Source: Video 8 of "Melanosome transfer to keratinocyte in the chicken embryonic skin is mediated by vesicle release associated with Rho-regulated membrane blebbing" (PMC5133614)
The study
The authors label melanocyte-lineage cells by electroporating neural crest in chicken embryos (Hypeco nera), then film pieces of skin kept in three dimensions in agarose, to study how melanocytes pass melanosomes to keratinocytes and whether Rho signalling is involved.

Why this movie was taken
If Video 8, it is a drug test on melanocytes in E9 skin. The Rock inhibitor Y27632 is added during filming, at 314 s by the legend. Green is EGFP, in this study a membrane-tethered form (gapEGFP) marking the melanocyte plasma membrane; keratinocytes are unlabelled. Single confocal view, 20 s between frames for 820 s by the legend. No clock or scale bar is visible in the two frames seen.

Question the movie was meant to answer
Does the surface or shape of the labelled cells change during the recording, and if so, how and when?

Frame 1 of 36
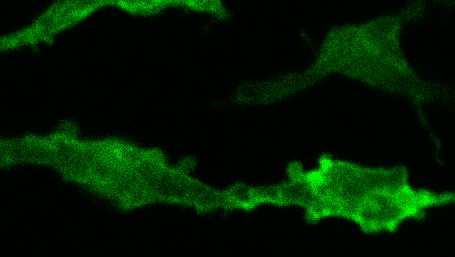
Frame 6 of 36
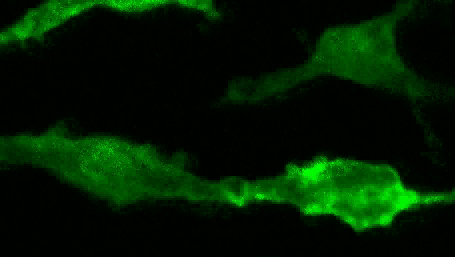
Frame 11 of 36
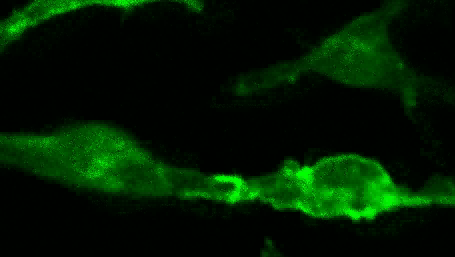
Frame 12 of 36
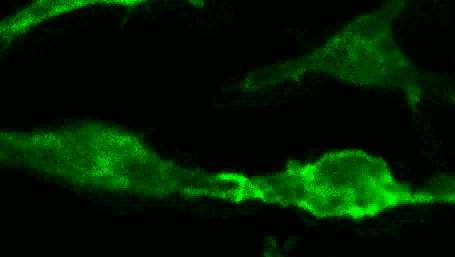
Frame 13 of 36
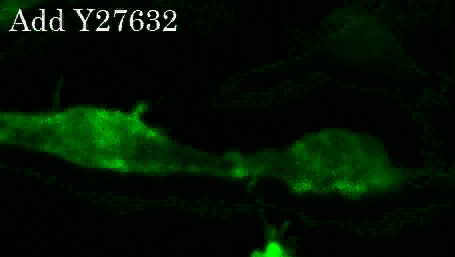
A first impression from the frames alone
One membrane-rich shoulder site carries knobs, then a short protrusion, then a flap and a strand, while its bright patch disperses. Seen: a gapEGFP-rich patch lies beside the shoulder knobs in frames 1-12. A patch at about the same shoulder reappears in frames 17-22 and shrinks to a speck by 23-25. As it shrinks, the adjoining rim brightens (22-24) and a short protrusion emerges above it (from about 21), which becomes the flap (30-34) and strand (35-36). Known: blebs and protrusions need spare membrane, which folds can supply. Inference: this may be a lasting membrane reservoir or cortical hotspot whose output switches from bleb to actin-driven sheet when Rock is blocked, so the drug would change the type of protrusion rather than its site. The focal jump at frame 13 breaks continuity, so identity of the site before and after drug is uncertain.

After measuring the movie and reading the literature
Bleb-side bright spot later grows a bridge
In one embryonic chick pigment cell, a bright spot of membrane beside bulging blebs lay within about a micrometre or so of where a thin spike, and later a flap reaching a neighbouring cell, grew out; but the timing does not suggest that the spot unfolded into the flap, other protrusions of the cell had no such spot, and the change began before the drug was marked as added.

The question is whether one place on a pigment cell made blebs before a Rock inhibitor and a sheet afterwards, fed by a local store of membrane. The decisive tests, marking the patch membrane or imaging in depth through the focal jump, cannot be run here, and the one specificity test that could be run went against the idea: 1 of 4 protrusion tracks on this cell began over bright membrane.

The paper's file s4 holds the same recording in cleaner form. Early on, a bright patch of membrane-bound GFP lies where the narrow neck meets the rounded body, beside two blebs, at about twice the body's brightness but near the display ceiling. At frame 13 the image jumps by about 22 pixels and dims. The patch can still be found, 4 to 11 pixels from where the outline predicts. The method errs by 9 to 13 pixels in undisturbed frames, so one lasting site is plausible, not proven. A knob left of the patch is seen on both sides of the jump.

The later story needs correcting. The protrusion starts at frame 21, with the patch near its greatest. The patch vanishes by frames 25-26, while the outside signal stays low until frame 29, about two minutes later, and ends larger than the patch's excess. Other parts of the rim brighten too. Simple emptying into the flap fits poorly, although a single plane cannot exclude hidden flow. Smoothing of the notch is a simpler reading of the patch's loss.

A second cell may matter: its filopodium appears to meet the new protrusion at frames 22-24, and the flap later bridges that gap. This is one event.

Timing also weakens the drug link. Both cells lose most bleb roughness by frames 8-9, before the caption at 13, and a thin spike stands beside the patch in frames 9-12, absent in 3-8. It lies about a micrometre from where the later protrusion starts. Early exposure, spontaneous change, imaging stress or focal drift could explain this.

The authors report blebs giving way to filopodia, and Figure S4 shows this cell with arrows on the shoulder blebs, and the final strand. The passages read do not discuss the site. Bleb-to-actin switching, bleb-base invaginations and blebs at concave contours are known. No other opened movie repeats the drug test. This is one shoulder in one cell, a case of known behaviour.

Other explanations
(1) Membrane reservoir emptying into the flap, about 10%. For: excess falls 413 to 25 over frames 22-24 with a shoulder-rim peak at 23. Against: protrusion starts with patch near its maximum, flap lags about 2 min, flap signal exceeds patch excess, mid-rim brightens too, and 3 of 4 tracks had no patch. (2) Contact-guided protrusion as main cause, about 20%, and compatible with the best reading as a contributor. For: meeting at 22-24 and later bridge. Against: spike at this shoulder in 9-12 with no visible contact. One event only. (3) Different places before and after, or a focus effect (fold seen edge-on at one depth), about 15%. For: image jump of about 22 px and dimming at frame 13, registration error, spike offset. Against: patch visible in 13-14 within 4-6 px of the predicted place.

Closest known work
Nearest: PMC5133614 (source, opened by passages): same cell, bleb-to-filopodia change reported; no site analysis. PMC13213987 (opened by passages): describes membrane invaginations as proposed reservoirs for blebs and finds invaginations forming anew at the bleb base; melanoma M2 cells switch from filopodia to blebs on serum. Same: membrane structure at bleb base and switching. Different: cultured cells, not followed from bleb to sheet at one site. PMC5532237 (opened by passages): in Dictyostelium blebs favour concave contour and flank pseudopods. Same: notch site, blebs and actin protrusions side by side. Different: organism, no drug. PMC10110502 (opened by passages): zebrafish germ cells shift from blebs to actin-rich protrusions with tissue setting, correlated with RhoA activity; not site-resolved. PMC11426248 (abstract opening only): Y-27632 and tunnelling nanotubes. PMC7687863 (opened by passages): Arp2/3 in melanoblasts, not this switch. Left as new: one melanocyte shoulder in tissue followed from bleb to spike to flap, n = 1.

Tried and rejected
Position relative to body centroid rejected in x because the crop was tied to the patch. Cell-neck bright ring rejected as landmark because it changes form through frames 12-17. First spike strip caught the cell edge and was replaced by the outline-based test, which finds the visible protrusions and finds nothing in frames 3-8. That test covers only part of the outline (neck and tail cropped) and shoulder and prong peaks may merge. Bleb index after frame 13 for the left cell not used because filopodia and dim focus enter it. Rim and flap signals are approximate because the contour finder follows the flap once it joins the body.

